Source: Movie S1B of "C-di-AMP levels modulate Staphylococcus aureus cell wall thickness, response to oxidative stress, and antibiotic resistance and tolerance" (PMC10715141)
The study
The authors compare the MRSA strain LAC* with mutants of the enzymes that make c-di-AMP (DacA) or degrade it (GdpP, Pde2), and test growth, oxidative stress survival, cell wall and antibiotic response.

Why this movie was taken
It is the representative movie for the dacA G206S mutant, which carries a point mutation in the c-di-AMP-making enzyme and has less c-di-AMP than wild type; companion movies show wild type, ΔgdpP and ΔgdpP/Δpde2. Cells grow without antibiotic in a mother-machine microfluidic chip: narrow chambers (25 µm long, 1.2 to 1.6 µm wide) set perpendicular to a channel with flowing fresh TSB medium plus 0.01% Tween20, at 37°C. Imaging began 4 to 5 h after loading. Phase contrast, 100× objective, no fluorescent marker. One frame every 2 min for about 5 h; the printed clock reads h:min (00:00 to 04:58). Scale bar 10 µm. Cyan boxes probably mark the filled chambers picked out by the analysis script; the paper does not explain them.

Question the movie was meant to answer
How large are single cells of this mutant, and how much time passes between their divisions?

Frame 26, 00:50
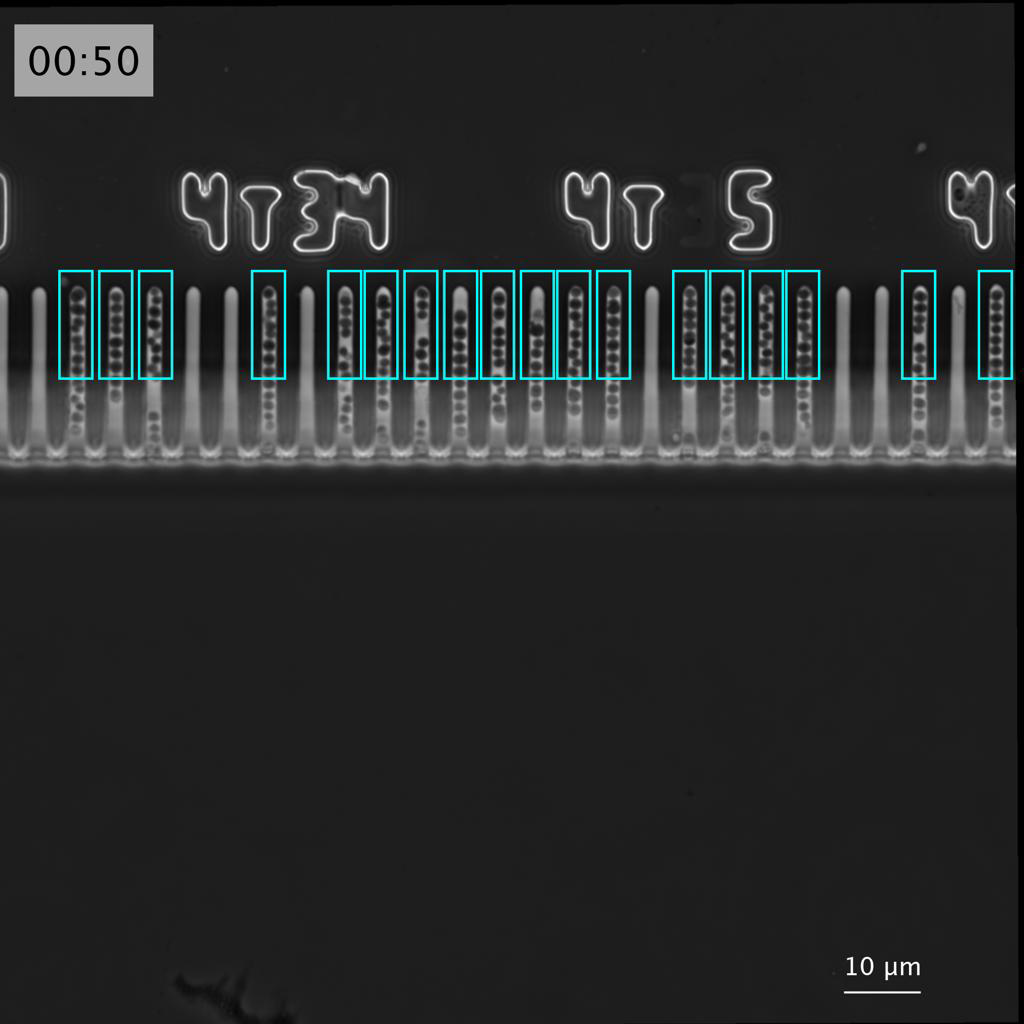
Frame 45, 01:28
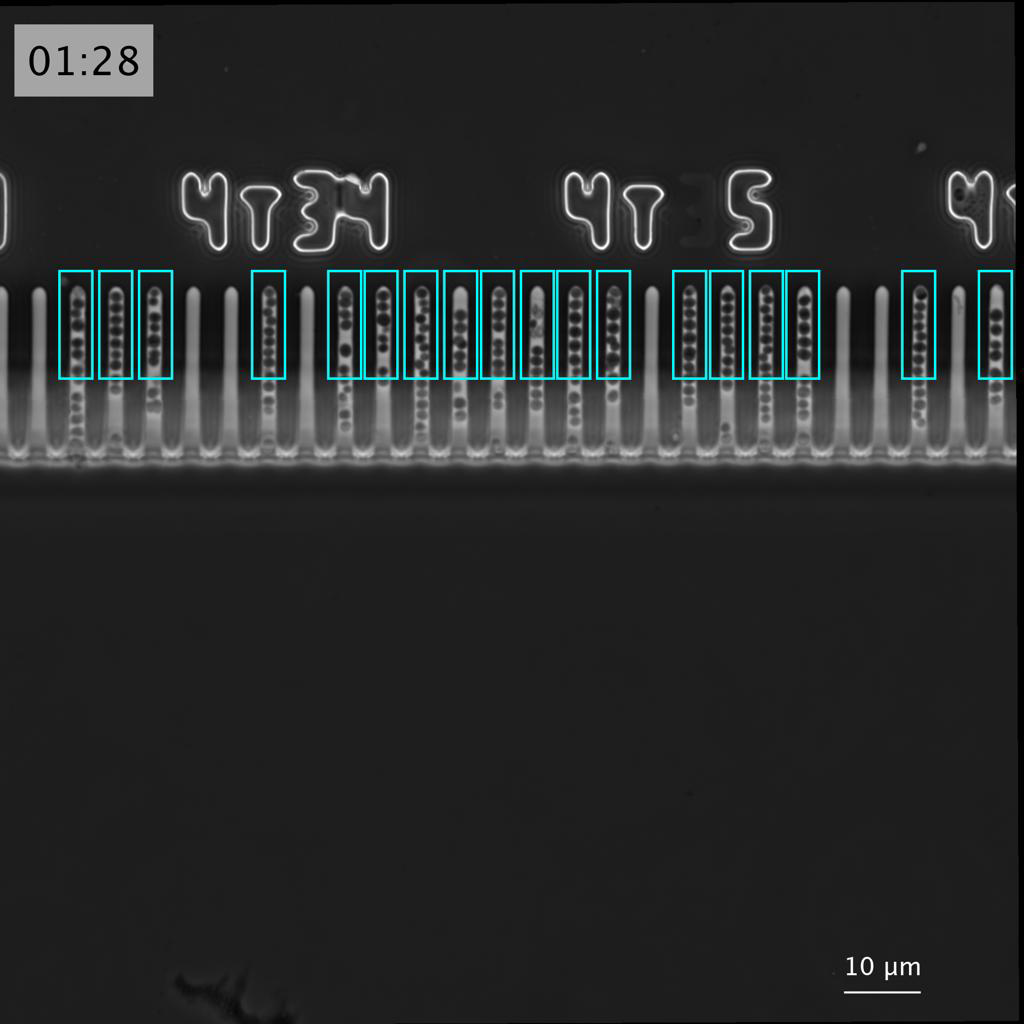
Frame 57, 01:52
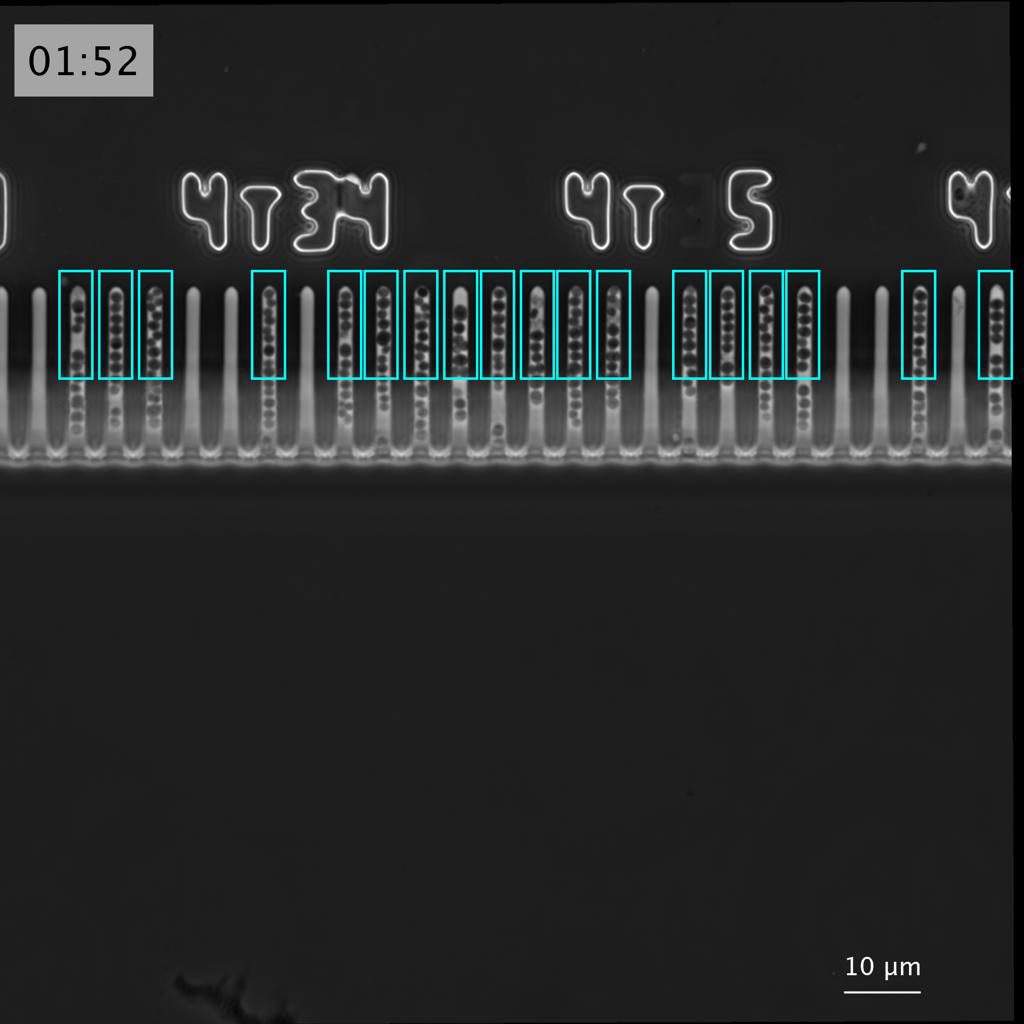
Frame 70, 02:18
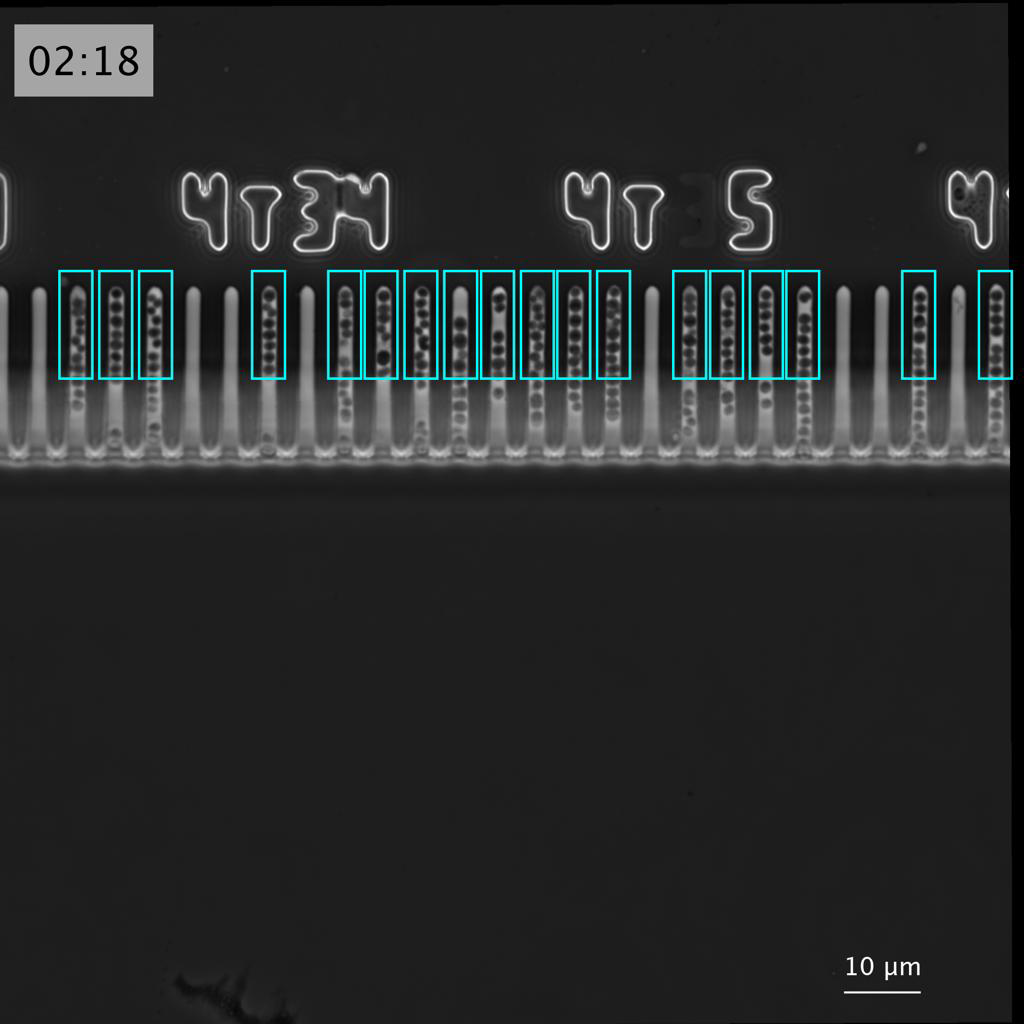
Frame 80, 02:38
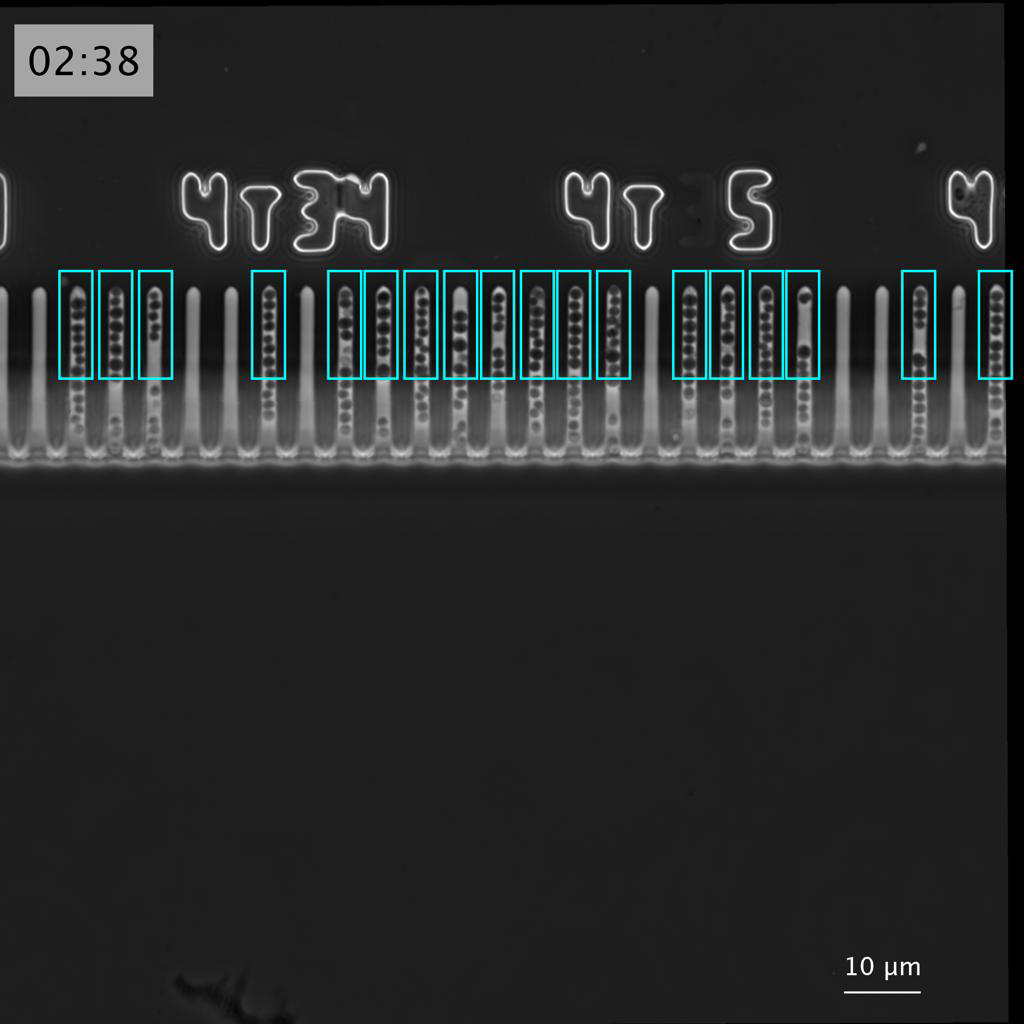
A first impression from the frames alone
Probable spontaneous lysis without antibiotic is concentrated in a few lineages. Frames show: about a dozen dense cocci turn pale in place, mostly within one 2 min interval, in six of eighteen chambers. Four are in one chamber (01:50, 02:06, 02:18, 04:08), and three other chambers have two each. Most chambers show none in five hours of the same medium. Established knowledge: low c-di-AMP is linked to more osmolyte uptake, and phase darkness reports dense cytoplasm. Inference: cells in one chamber are close kin, so fragility could be inherited for a few generations through a misbuilt septum, uneven wall or damaged proteins, or a lineage may have mutated. Conversely, lysis-free chambers could carry a compensatory mutation. Shared local conditions, or debris from the first lysis, could also explain the clustering. Numbers are small, and the wild-type movie also shows pale remnants.

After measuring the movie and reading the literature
Staphylococci burst spontaneously; lineage clustering not shown
In one movie of low-c-di-AMP Staphylococcus aureus, about 22 cells in 11 of 18 chambers lost their density without any antibiotic, with no more bunching than chance by eye count, and wild-type cells did the same.

What could not be tested comes first: no lineage tree, no membrane dye, no replicate movie and no blinded scoring were available, so kinship and cause remain open.

Some round, phase-dark staphylococci in this movie lose their density while staying where they are and leave a pale ghost. In four of eight measured traces a fixed spot jumps from cell level to 0.6-0.9 of medium in one 2-min frame and stays pale for many frames; the other four are confounded by moving neighbours. Loss of cytoplasm is the natural reading, not a proven one.

The claim that lysis is concentrated in a few lineages is not supported. Scoring all 18 boxed chambers, I find 22 clear events in 11 chambers, or 27 in 14 if doubtful ones count. The chamber with four deaths is as described, but the first reader missed many events elsewhere. Counts per chamber look random (variance/mean 1.11, p=0.37), and one chamber with four is expected in half of shuffles; the reader's shorter list would have given p=0.017. Against me: weighting by occupancy gives p=0.055, pairs within 40 min are somewhat frequent (7 against 3.75, p=0.08, gone without that chamber), and a low-precision detector gives clustered candidates, though it does so raw in wild type too and only 12 of its 58 candidates match scored events. A brief kin effect is possible in one chamber, not shown.

Wild type does the same: about 20 ghost-forming losses in 17 of 23 chambers, about 15 of them checked at full frame rate. Ghosts also occur in the six ΔgdpP chambers viewed. Whether the mutant lyses more often is unsettled. Per chamber-hour the ratio is 1.4 (CI 0.8-2.6); with full-rate events only it is 1.8 (0.9-3.5), or 2.1 per detected cell (1.1-4.1, p=0.03), and the detector gives 2.3. I think a modest excess is more likely than not, from one movie per strain.

The source uses these movies for size and generation time. Its Fig. S1A tests dead cells by propidium iodide and, by strain order, stars dacA G206S alone, while the main text names only the other strains; the plot could not be displayed. The same mutation in another background lowers autolysis in buffer (PMC3754961), so stronger autolysis is not an obvious cause; osmotic overload (PMC5836111) is an untested alternative.

Conclusion: sporadic lysis shared with wild type, perhaps raised in the mutant; no supported inheritance and no evidence of mutant or suppressor lineages.

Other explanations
(1) Short-lived kin-shared fragility: for, three lyses within 28 min in x=345 and pair excess p=0.08, occupancy-weighted p=0.055; against, unweighted counts random and the pair excess goes without x=345 (p=0.32). About 15%. (2) Mutated lysis-prone or compensated lineages: lysis-free chambers are not more numerous than chance (p=0.15), and x=345 still had growing cells; no sequencing. About 3%. (3) Local chip conditions or debris toxicity: cells next to ghosts went on growing (x=803, x=918); not tested quantitatively. About 4%. (4) Optical or flow artefact: excluded for the four clean stationary traces; explains most automated candidates (flushed columns). About 3% for the eye-scored set as a whole.

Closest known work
Nearest: PMC10715141 (source, opened), Fig. S1A: same strain, bulk dead-cell fraction marked different; left over here is only the timing and the chamber-wise count of single-cell paling. PMC3754961 (opened at passages): the same G206S change in another background REDUCES spontaneous and Triton autolysis in buffer; differs in strain and in being non-growing. PMC5836111 (opened at passages): dacA deletion grows poorly in rich medium, with opuD, alsT or respiration suppressors; osmotic rationale, no single-cell lysis in the passages read. PMC3164647 (opened at passages): gdpP loss rescues LTA-less cells and raises autolysins; no dacA lysis. PMC8372035 (opening only, not opened): single-cell lysis under beta-lactam. Searches returned no study of lineage-clustered spontaneous lysis in S. aureus; that is a limited search.

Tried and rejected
Needed but not possible: lineage trees with kinship test, membrane dye, blinded scoring, replicates, eye scoring of ΔgdpP/Δpde2 and of 18 ΔgdpP chambers. Automated detector: 58 dacA, 22 WT, 35 ΔgdpP, 8 ΔgdpP/Δpde2 candidates; rejected as evidence since 12/58 match eye-scored events and 9/22 are recalled, but its 2.3-fold dacA/WT excess and its raw clustering (also in WT) go against my reading and are reported. It also ranks ΔgdpP above WT, which eye viewing does not suggest. Some full-rate panels were aimed at wrong chambers; the repeat hit the picture limit, so WT x=753, 792, 829, 944, 982 and dacA x=613 frame 53 rest on 2-frame strips. Seen but not quantified: some victims shrink and darken for many minutes first (x=116 from frame 82; x=498 frames 112-126; WT x=257), and one WT giant cell (x=486) fades slowly.

